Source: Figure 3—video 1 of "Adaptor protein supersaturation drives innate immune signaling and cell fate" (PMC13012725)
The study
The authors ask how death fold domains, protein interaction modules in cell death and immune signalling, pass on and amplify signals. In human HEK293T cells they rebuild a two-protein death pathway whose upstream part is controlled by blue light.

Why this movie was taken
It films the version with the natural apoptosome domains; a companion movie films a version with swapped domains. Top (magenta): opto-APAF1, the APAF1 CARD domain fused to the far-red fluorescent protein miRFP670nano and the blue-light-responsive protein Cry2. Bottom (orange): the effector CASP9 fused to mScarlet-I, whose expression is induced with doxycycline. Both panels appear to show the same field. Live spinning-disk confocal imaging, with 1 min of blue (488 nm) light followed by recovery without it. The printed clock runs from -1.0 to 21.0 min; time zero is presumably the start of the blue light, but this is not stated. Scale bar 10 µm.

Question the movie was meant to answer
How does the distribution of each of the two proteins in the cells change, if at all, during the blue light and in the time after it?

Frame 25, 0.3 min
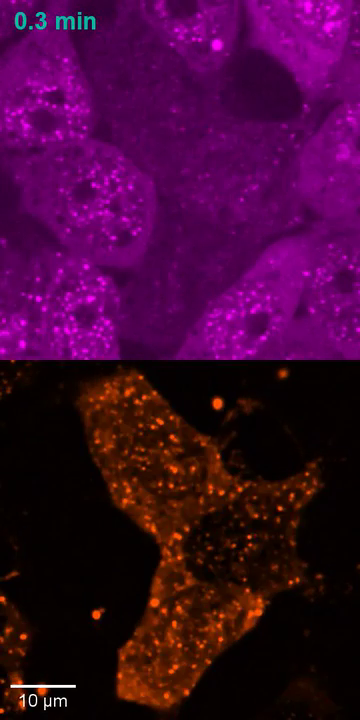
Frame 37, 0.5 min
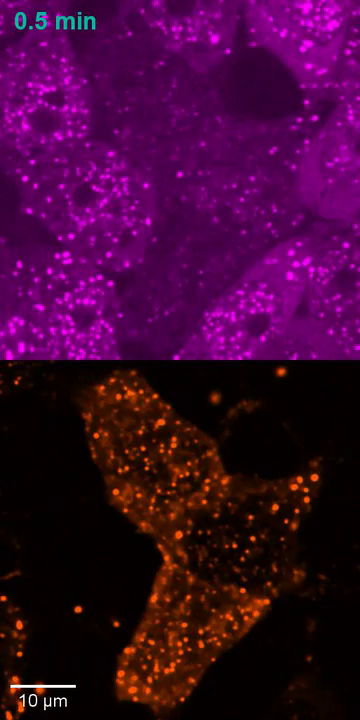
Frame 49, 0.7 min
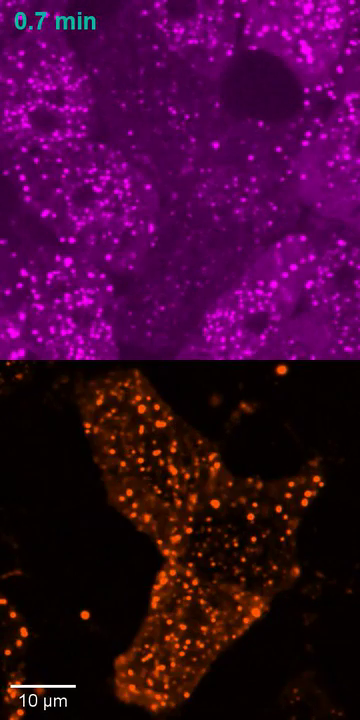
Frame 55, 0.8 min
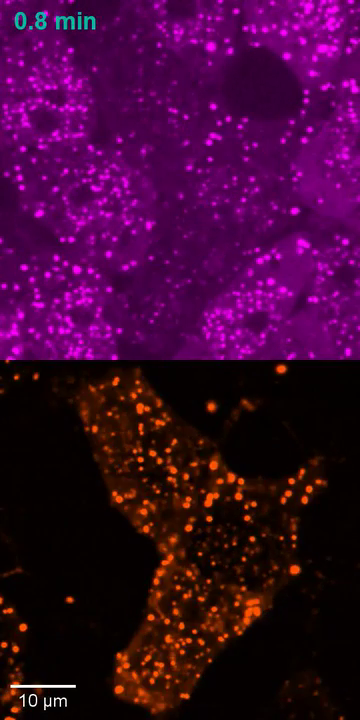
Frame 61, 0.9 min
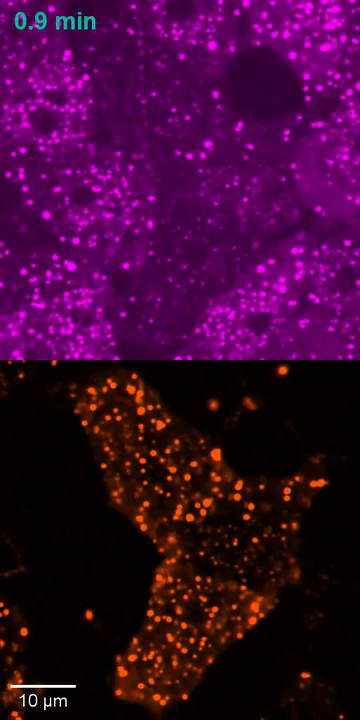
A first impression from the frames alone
Sparse opto-APAF1 condenses a large CASP9 pool within seconds, with CASP9 puncta visible as early as or earlier than the scaffold's. Between 0.0 and 0.3 min CASP9 puncta become numerous in cells where opto-APAF1 puncta are few or barely visible, and the diffuse CASP9 drops. Many bright CASP9 bodies have only weak opto-APAF1 partners. Small, sub-visible APAF1 oligomers may recruit many CASP9 molecules each, or CASP9 may be close to its own assembly threshold and add to itself. Either would be amplification at the recruitment step, in contrast to roughly matched binding. Different brightness and detection of the two fluorophores could exaggerate the effect.

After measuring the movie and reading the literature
CASP9 spots become visible before their APAF1 scaffold
In one cluster of three cells, CASP9 spots become visible roughly 5-10 seconds before spots of the light-controlled scaffold APAF1 that recruits it, but the movie cannot tell whether a little scaffold really gathers a disproportionate amount of CASP9.

Opto-APAF1 is an APAF1 CARD on a blue-light oligomerising module, and CASP9 joins by binding APAF1's CARD. The reader proposed that sparse APAF1 gathers a large CASP9 pool, with CASP9 visible as early or earlier. Tests that would settle the cause (calibrated ratios, CARD mutants, faster imaging, a repeat of this pair) cannot be run from this movie, which offers three touching cells.

What is seen is an order. CASP9 puncta outnumber APAF1 puncta 101 to 43 at 0.3 min, from 17 and 4 before light, and the counts converge at 155 and 137 by 1.0 min. As a fraction of its own plateau, CASP9 is ahead at 0.3 min in 3 of 3 regions, and the half-time lead is clear in 2 of 3. Over 73 tiles the gap at 0.3 min is 0.27 (0.19-0.35), but at 0.1 min there is none.

Visibility explains part of it. I gave CASP9 the contrast and noise of APAF1: its puncta still lead, 154 to 39 at 0.3 min. With contrast halved, so that final counts agree, the lead shrinks to 70 against 39 and stays robust in only 1 of 3 regions. Averaging shows APAF1 at CASP9 positions from 0.1-0.2 min, and four of four brighter neighbouring regions without CASP9 reach half-maximal APAF1 puncta by 0.15-0.25 min. CASP9 is therefore not seen clustering without scaffold.

Disproportion is undecided. CASP9 loses 49%, 21% and 42% of its diffuse pool in the three regions. APAF1 loses about 20% with no haze correction, 40% or more with plausible ones. By 1.0 min 80% of bright CASP9 bodies carry detectable APAF1.

Dimming is an unlikely main cause: the companion movie's mScarlet-I does not fall. A brightness step at 3.0 min makes later orange levels unusable.

The best reading is client recruitment to small APAF1 oligomers, with CASP9 the easier protein to see. CASP9 self-addition is disfavoured by the paper's DAmFRET and by reversal after light, though CARD filaments in vitro keep it open. Native apoptosomes pair CASP9 and APAF1 CARDs nearly one to one.

Figure 3C plots both CV curves on a minutes scale without discussing order. Light-induced bait-prey co-clustering is established, as are CRY2 oligomers in HEK293T. What is left as new is a brief visibility lead in three cells.

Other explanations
1. True recruitment amplification: small APAF1 oligomers each gather many CASP9. For: the lead survives full contrast matching; APAF1/CASP9 excess at unclipped bodies rises 0.05 to 0.22 from 0.2 to 1.0 min. Against: no calibration; late ratio excludes clipped bodies; disproportion of pools rests on the haze value; middle region shows no CASP9 excess. Likelihood 0.2.
2. CASP9 adds to itself. For: CASP9 CARD filaments in vitro (PMC13626777). Against: low AmFRET of CASP9 CARD with either seed (Fig 3-figure supplement 1A); puncta fall after light. Likelihood 0.05.
3. Bleaching, dimming, focus or display. For: orange step at 3.0 min; far orange haze falls about 9% in the pulse. Against: companion mScarlet-I does not dim steadily in its pulse; surround constant; new puncta are visible. Likelihood 0.05 as the main cause.
4. CASP9 clustering ahead of any APAF1: not supported, since APAF1 excess is present from 0.1 min on averaging, and the gap at 0.1 min is nil.

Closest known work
Nearest opened: PMC8664570, CRY2-based light-induced co-clustering, where an interacting prey joins bait clusters. Same kind of event; different proteins and animal, no onset order in the passages read. What is left as new is only the 5-10 s CASP9 visibility lead in three cells.
PMC13012725 (source, opened): same movie and CV curves, no order analysis.
PMC5482817 (opened): CRY2 clustering depends on concentration, less for CRY2clust; no client.
PMC12661439 (opened): CRY2 tetramers in HEK293T under light, measured by brightness; supports sub-visible oligomers; no CASP9.
PMC5050015 (opened): native apoptosome, four APAF1 CARDs with three or four CASP9 CARDs; 3 to 5 procaspase-9 each. Argues against large excess, but purified and not CRY2-driven.
PMC13626777 (opened): isolated CASP9 CARD filaments and droplets in vitro.
PMC10366993 (opened): direct Cry2olig-caspase fusions, CARD removed.
No hit in ten searches reports this lead; absence from this search is weak evidence.

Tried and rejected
My first submission said that both proteins lose similar fractions. That rested on one haze value (16) and is withdrawn: APAF1 loss runs from 0.18 to 0.77 across plausible haze values in the top and bottom cells. I also said that the middle region shows little lead; its nucleus does show one by half-time (0.36/0.20) but not after halved contrast matching (12/11).
Outside bodies, dark area and the 'left neighbour' in checks were placed with wrong coordinates and are withdrawn; corrected positions are in a check. Those bodies move and clip, so they are not brightness standards. A dim CASP9 cell at the left edge loses its diffuse median from 43 to 10, more than the central cells; it moves and has no clean APAF1 measure, so it was not used. The video 2 orange total dips at one time point (57 to 51) and recovers.
The top-2% metric is nonlinear; scaling the APAF1 plateau gives 0.54 for 0.46, so it does not create the gap. Longer life of CASP9 puncta after light was not pursued because of the step at 3.0 min. A check (views) showed the same order by eye.

